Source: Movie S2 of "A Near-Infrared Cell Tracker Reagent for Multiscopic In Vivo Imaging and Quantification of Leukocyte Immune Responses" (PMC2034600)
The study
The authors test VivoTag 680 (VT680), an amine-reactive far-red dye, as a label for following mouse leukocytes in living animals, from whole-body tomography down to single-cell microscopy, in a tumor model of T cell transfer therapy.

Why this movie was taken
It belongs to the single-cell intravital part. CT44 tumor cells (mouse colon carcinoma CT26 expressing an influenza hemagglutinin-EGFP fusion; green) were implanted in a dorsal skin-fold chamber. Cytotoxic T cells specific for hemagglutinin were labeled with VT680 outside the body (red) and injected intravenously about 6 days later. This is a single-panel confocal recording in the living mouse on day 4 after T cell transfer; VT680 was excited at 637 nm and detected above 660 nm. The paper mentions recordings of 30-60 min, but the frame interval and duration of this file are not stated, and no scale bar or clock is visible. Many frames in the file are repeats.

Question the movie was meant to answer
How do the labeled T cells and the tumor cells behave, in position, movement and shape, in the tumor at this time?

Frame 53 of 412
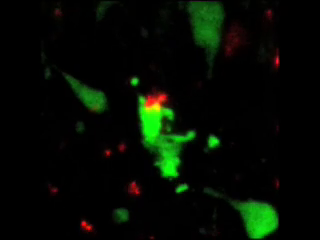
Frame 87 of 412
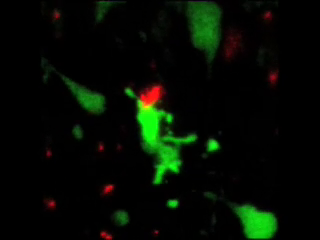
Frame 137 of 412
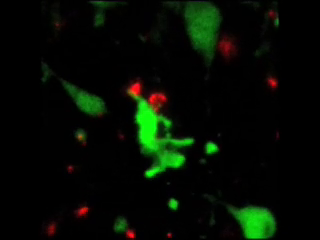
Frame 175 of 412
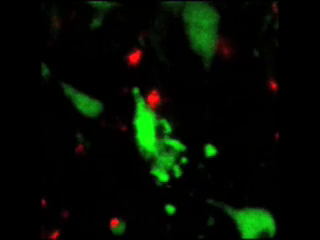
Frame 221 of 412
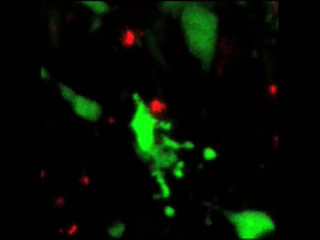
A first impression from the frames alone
Small EGFP-positive body holds its signal under contact, then splits and vanishes while the labeled cell stays beside it. Seen: a labeled cell arrives at about 129 and remains on the body. EGFP persists through 165, is nearly gone at 175-176 and does not return, and the labeled cell later crawls off. A lag, then abrupt cytosolic signal loss, is what membrane permeabilization or breakup after a lethal hit would look like (established for CTL killing). Inference: this is the best kill candidate in the movie. The body is small, so it could be a cell cap, an older fragment, or an object leaving the focal plane.

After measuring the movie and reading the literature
Small green body fades beside T cell
In one mouse tumor movie, one of two small green bodies touched by labeled T cells split and lost most of its glow within about a minute, while the other was touched at least as long and kept its glow; whether the T cell caused the loss is untested.

The tests that would show killing cannot be run here: there are no neighboring z planes, no death reporter and no control T cells. The one comparison the movie allows went against a simple contact-causes-loss reading. Of two small EGFP bodies with a scorable T cell contact, one lost its signal and one did not.

What is seen is clear. A small body near the tapered tumor cell is met by labeled T cell 3 at about frames 113-119, earlier than the first reader wrote, and the contact criterion holds through 169, about 4 min on the time base inferred from Fig 2F. Its EGFP then falls. After removing background and red spill, 37% is left in about half a minute and 16% in about one minute, with a weak tail for two minutes. A side lobe appears at 171, two dim lobes remain to about 191, and nothing returns. Other EGFP objects do not fade in step, and drift is tiny.

What this means is less clear. Breakup or leakage of the body is the best account, about even odds. The splitting and steepness support it. Several measurements do not. The body brightened four-fold before any contact, so its visible section could change by itself. Its remaining signal widened as it dimmed, and the T cell's red dipped and recovered in the same minute, as a local focus shift might produce. Leaving the focal plane is therefore a serious rival, at about 30%. A phagocyte without label could also have removed it.

Killing of a whole tumor cell by this T cell is unlikely, about 10%. The body is far smaller than intact tumor cells. T cell 4 was on a second small body for about 5 min, longer than the first contact, without matching loss. In the nearest opened study over 95% of contacts in vivo were nonlethal, and contacts in another averaged 49 min with antigen but 3.9 min without.

The source paper prints the episode without comment. Fig 2F labels T cell 3 touching the body at 06:00 and 09:00, and the body is gone at 12:00; the passages read discuss only the central cell. Movie S1 offers no comparable case. This is one real event of uncertain cause, and a low-interest example of a known kind.

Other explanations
1. The body left the focal plane or was pushed out of it: about 30%. FOR: slow brightening before contact, widening while dimming, signal vanishing from every circle size, red dip and recovery, no z data. AGAINST: splits into two lobes, much steeper than earlier changes, neighbors do not fade; tapered and upper cells rise mainly at 177-183, after most of the loss.
2. Uptake or tearing by an unlabeled phagocyte, or the body is a moving host cell carrying EGFP: about 15%. FOR: shape changes before contact, lobes separate. AGAINST: no uptake visible; unlabeled cells cannot be seen.
3. Spontaneous lysis of an already dying fragment, T cell a bystander: included in the 50% above; not separable from T cell causation with 1 event.
4. Bleaching, lateral drift, repeated or spliced frames, display scaling: under 5%.

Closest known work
Nearest opened: PMC8410835 (passages): over 95% of CTL contacts with melanoma in vivo were transient (median 15 min) and nonlethal; under 14% of apoptoses followed a single CTL. Same: short contacts, mostly without outcome. Differs: nuclear fragmentation reporter, 77 events, whole tumor cells. Left as new: only one example of a small EGFP body fading within about a minute after about 4 min of contact, cause untested.
PMC7681101 (passages): mean contact 49.4 min with antigen and 3.9 min without; caspase signal changes over about 20 min. The contact here is nearer the non-antigen value.
PMC8383813 (passages): T cell engagement and caspase reporter in zebrafish; no rapid EGFP loss in passages read.
PMC5173323: only reference-list text returned, no comparison.
PMC2268880, PMC2118741: not available, not compared.

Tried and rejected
Bleaching and drift: rejected. Frame repeats: accounted for. Red-to-green spill: real, so removed; the loss stays but is slightly less complete, 16% rather than 9% left at 179. Spread within the plane: not seen to 18 px. Whole-movie loss detector: flags the body, but other hits are moving edges, the restless central cell, a thin retracting tail, the body's own motion and red spill, so it gives no rate of spontaneous loss. Contact criterion on the bright round fragment: 147 images from frame 3, probably green-to-red spill in a saturated object (my inference; not inspected), so not counted. Detector on Movie S1: failed, stage jumps.

